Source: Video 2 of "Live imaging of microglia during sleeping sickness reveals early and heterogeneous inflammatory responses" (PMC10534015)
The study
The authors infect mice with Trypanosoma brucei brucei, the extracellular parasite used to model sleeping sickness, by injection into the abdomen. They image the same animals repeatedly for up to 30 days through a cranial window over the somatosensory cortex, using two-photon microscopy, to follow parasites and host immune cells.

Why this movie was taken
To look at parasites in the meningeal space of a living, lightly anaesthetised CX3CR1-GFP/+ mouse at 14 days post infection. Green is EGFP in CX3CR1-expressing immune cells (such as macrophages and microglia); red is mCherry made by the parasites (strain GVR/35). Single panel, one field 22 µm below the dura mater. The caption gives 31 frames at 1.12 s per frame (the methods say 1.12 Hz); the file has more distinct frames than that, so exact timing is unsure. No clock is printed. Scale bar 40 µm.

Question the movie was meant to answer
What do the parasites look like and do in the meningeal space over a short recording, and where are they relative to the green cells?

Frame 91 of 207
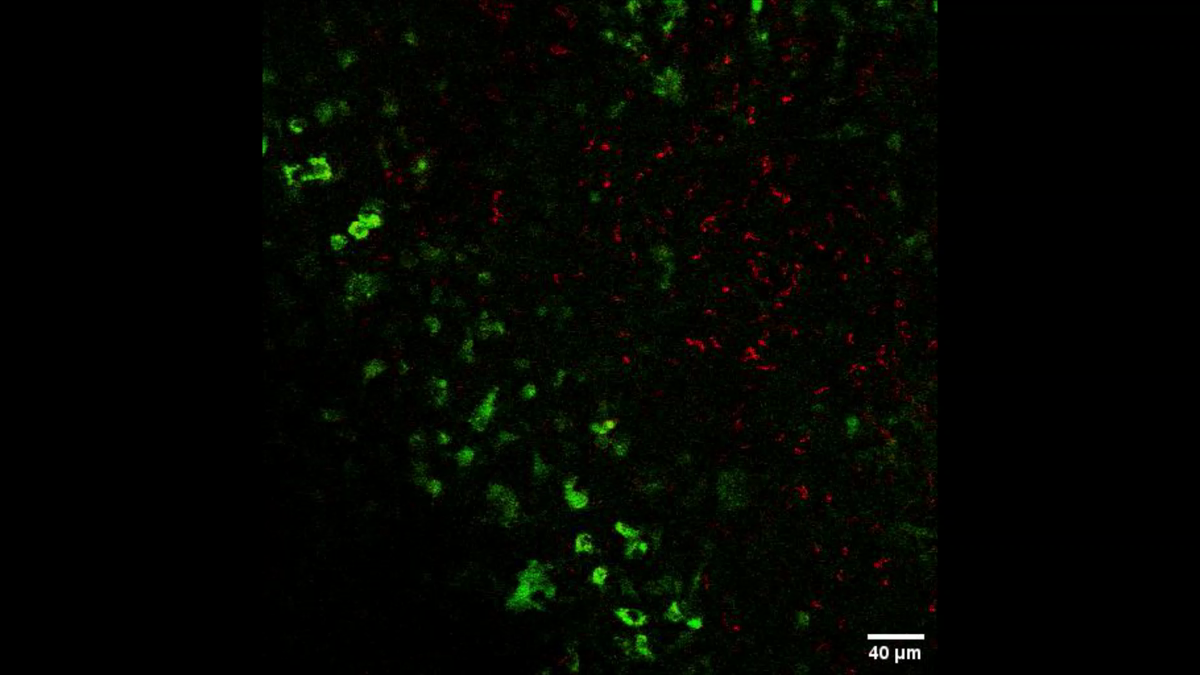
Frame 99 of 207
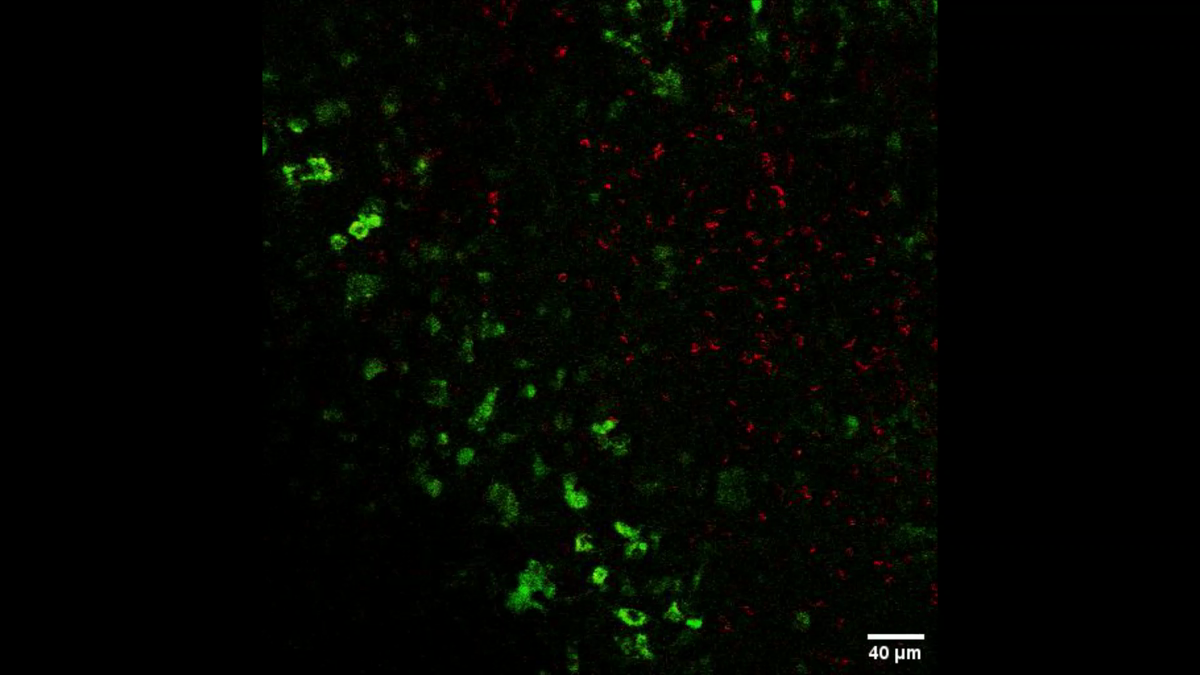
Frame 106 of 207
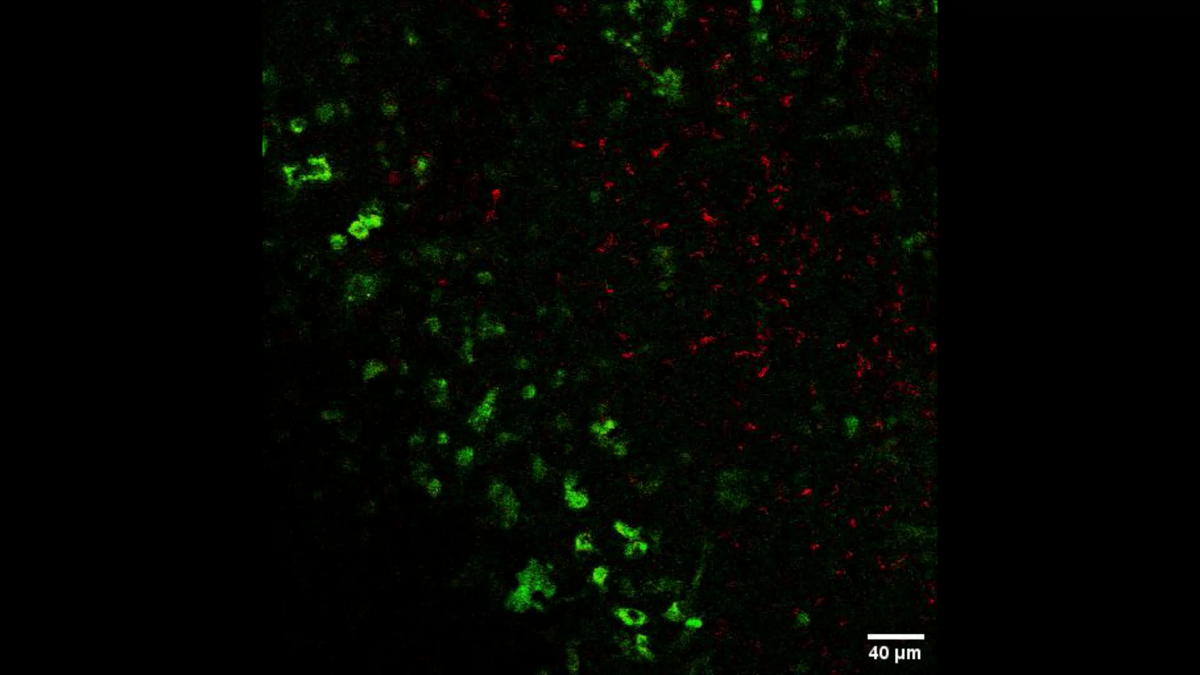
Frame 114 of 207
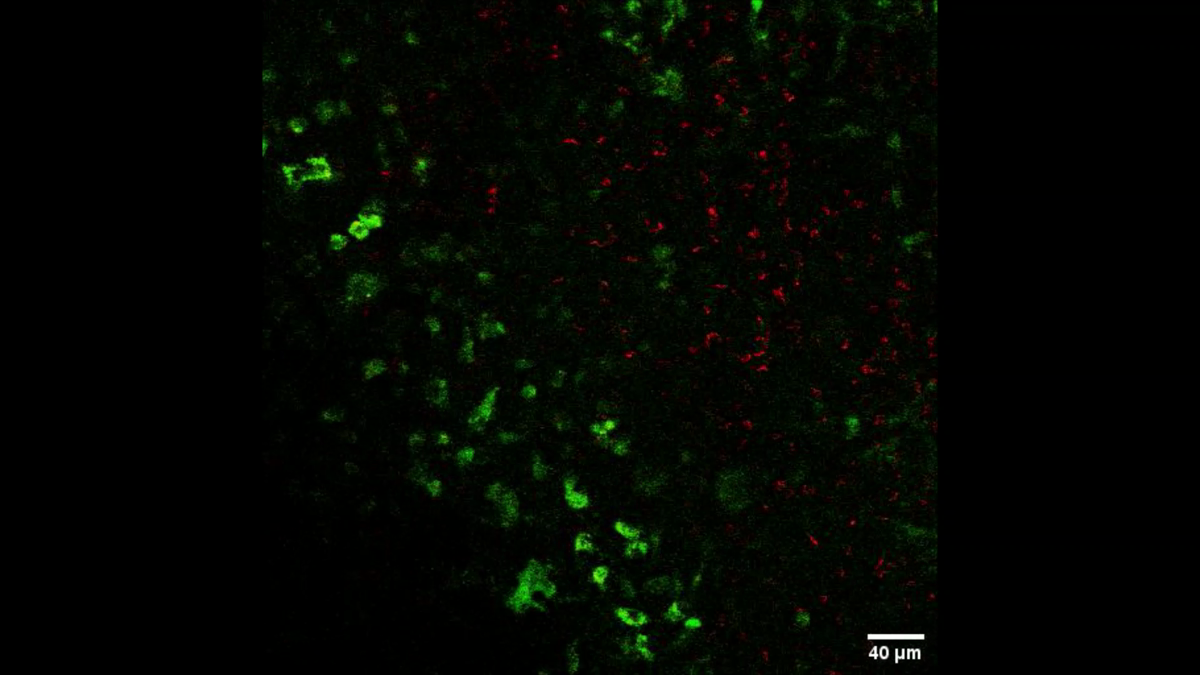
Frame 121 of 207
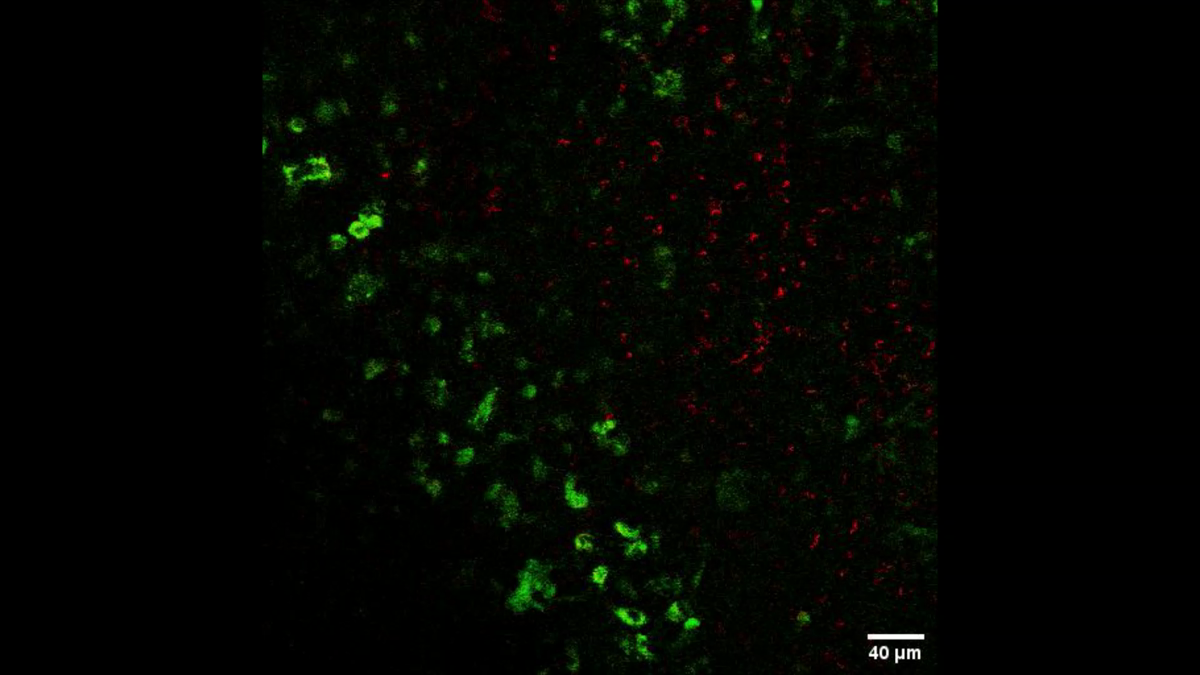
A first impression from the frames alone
One site in the dense zone stays occupied by mCherry for almost the whole recording while its surroundings turn over. Seen: mCherry is present within roughly 10 µm of one spot in nearly every sheet. It appears in turn as a streak, compact spot, sinuous thread (140), arch (162), branched shape (169), upright streak (185) and crosswise streak (204). The notes describe these as separate local bends. Together they form a persistent hotspot, although the summary finds only about 11% of the mCherry area in the dense zone still occupied after 22 s. Inference: a parasite may be anchored or trapped there by its flagellum, collagen or an unlabelled cell, or it may be a dividing pair or a retention niche that neighbours enter in turn. Chance re-occupation in a crowded area is the null explanation.

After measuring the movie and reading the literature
Parasites linger in small patches of brain covering
In one movie of one mouse, a spot among sleeping-sickness parasites in the brain covering stayed occupied for about half a minute, but it was only one of 16 such spots, which fits parasites lingering in small patches, as published in 2015, although there were more such spots than simple simulated wanderers produced.

Is one spot in a dense field of meningeal trypanosomes unusual because it stays red while its surroundings change? This is one field in one mouse; none of three other movies can test it.

The first thing to state is a test that went against the simplest answer. Free wandering parasites, simulated with z motion and tuned to match how quickly positions are vacated, give on average 3.0-6.5 spots occupied throughout, and at most 14. The movie has 16, which 0 of 120 runs reached; by area 5 of 120 did. An earlier, badly tuned simulation had suggested that free wandering sufficed; I withdraw that.

The observation itself holds. Over 31 distinct scans with negligible drift, an mCherry object lies within 10 µm of the spot in 31/31 and within 5 µm in 20/31, against 11.9 and 3.5 expected from independent placement. It survives four thresholds (29-31 of 31), although the number of perfect spots does not: 29, 16, 0 and 0.

What fails is uniqueness. The spot is 1 of 16 and some others are occupied more tightly. Pixels turn over because bodies bend and shift, while linked parasites move slowly: median step 2.4 µm per scan; 27 tracks of 20 or more scans have a median radius of gyration of 5.1 µm. Two successive tracks cover most of the time here. In scans 23-28 the object sits 5.5-9 µm away, which speaks against a fixed tether, and ten scans hold two objects, so a dividing pair or a neighbour is possible.

My reading is that this spot is an ordinary case of slow local movement, since a few such spots are expected from wandering alone. Why there are 16 is unresolved. Walkers held in small traps did not reproduce it (means 0.8-3.2), mean-square displacement shows no plateau, and scattering measured tracks gives 1.5-4.1 spots, although breaking tracks lowers that figure. Object splitting, threshold or a weak retention niche all remain open. Collagen, cells, depth and identity were not imaged, so any mechanism is untested.

The source paper, in the text read and in Figures 6 and 7 and the supplement, gives no tracks or dwell times. The nearest known result, Coles and colleagues (PMC4400075), reports the same strain in mouse dura mainly confined within localities less than 30 µm across, with occasional jumps and no net migration in 1901 tracks; a later review describes movement among collagen fibres within about 50 µm. The lingering is therefore known; only the unexplained excess of spots is left, and it is weak.

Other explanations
Retention niche used by successive parasites: about 10%. For: the unexplained excess of persistent sites (16 against 3.0-6.5). Against: late recurrence within 5 µm close to density expectation and matched by free walkers.

Dividing or conjoined pair here: about 10%, may coexist with the leading explanation. For: two objects in 10/31 scans and a branched blob at scans 18-20; the authors report conjoined parasites, not this site. Against: crossing parasites or motion during a slow raster scan look the same.

Tethered by flagellum or posterior end: about 5%. Against: object positions range over about 10 µm and stay off centre in scans 23-28. Known for T. carassii on fish vessel walls. A test needs fast volumes; cannot be run.

Independent chance re-occupation: about 1%. 31/31 seen against 11.9 expected; the random null gives 0-1 tracks of 10+ scans against 108 measured.

Drift, repeated frames or compression: under 1% for this site. Segmentation (splitting one body into two objects, threshold) may inflate the count of perfect sites; not excluded.

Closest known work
Nearest: PMC4400075 (opened passages), Coles 2015. Same strain (GVR35), mouse cortical dura, two-photon: trypanosomes "mainly confined within localities less than 30 μm across", occasional abrupt displacements, no net migration in 1901 tracks up to 121 s (Fig 10B, C legend read, image not viewed). Differs: thinned skull, about 8 frames/s, collagen shown. What is left as new: only the unexplained excess of fully occupied sites in this one field.

PMC5595162 (opened), 2017: trypanosomes squeeze among collagen fibres and move mainly within volumes about 50 µm across.

PMC3749981 (opened), Myburgh 2013: motile GVR35 in a thin meningeal layer; no confinement statement in passages read.

PMC4752354 (opened), Bargul 2016: tumbling trypanosomes stay in a 25 µm circle for 16 s in blood films; same scale, in vitro.

PMC6759355 (opened), Doro 2019: T. carassii anchors by its posterior end in zebrafish; different species and tissue.

PMC10667367 (opened): swimming speeds in artificial skin; no persistent sites in passages read.

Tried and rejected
Independent placement (rejected). Repeated frames and drift (excluded). Threshold artefact for the focal site (rejected; not rejected for the site count). My first Brownian null gave 22-30 sites with no misses and 4-6 with 25% misses at MSD 5-7 (3.9 at MSD 10), but left 16-32% to 24-48% of the zone never visited against 4.8% observed, so it was badly tuned and is withdrawn as support; re-run with z motion and random objects. Untuned variants in a check with an 8 µm slab reached up to 24 sites but had 60-92 tracks of 20+ scans against 27. Trapped walkers did not raise the count. Videos 3 and 4: first count contaminated by captions, redone. Literature searches.

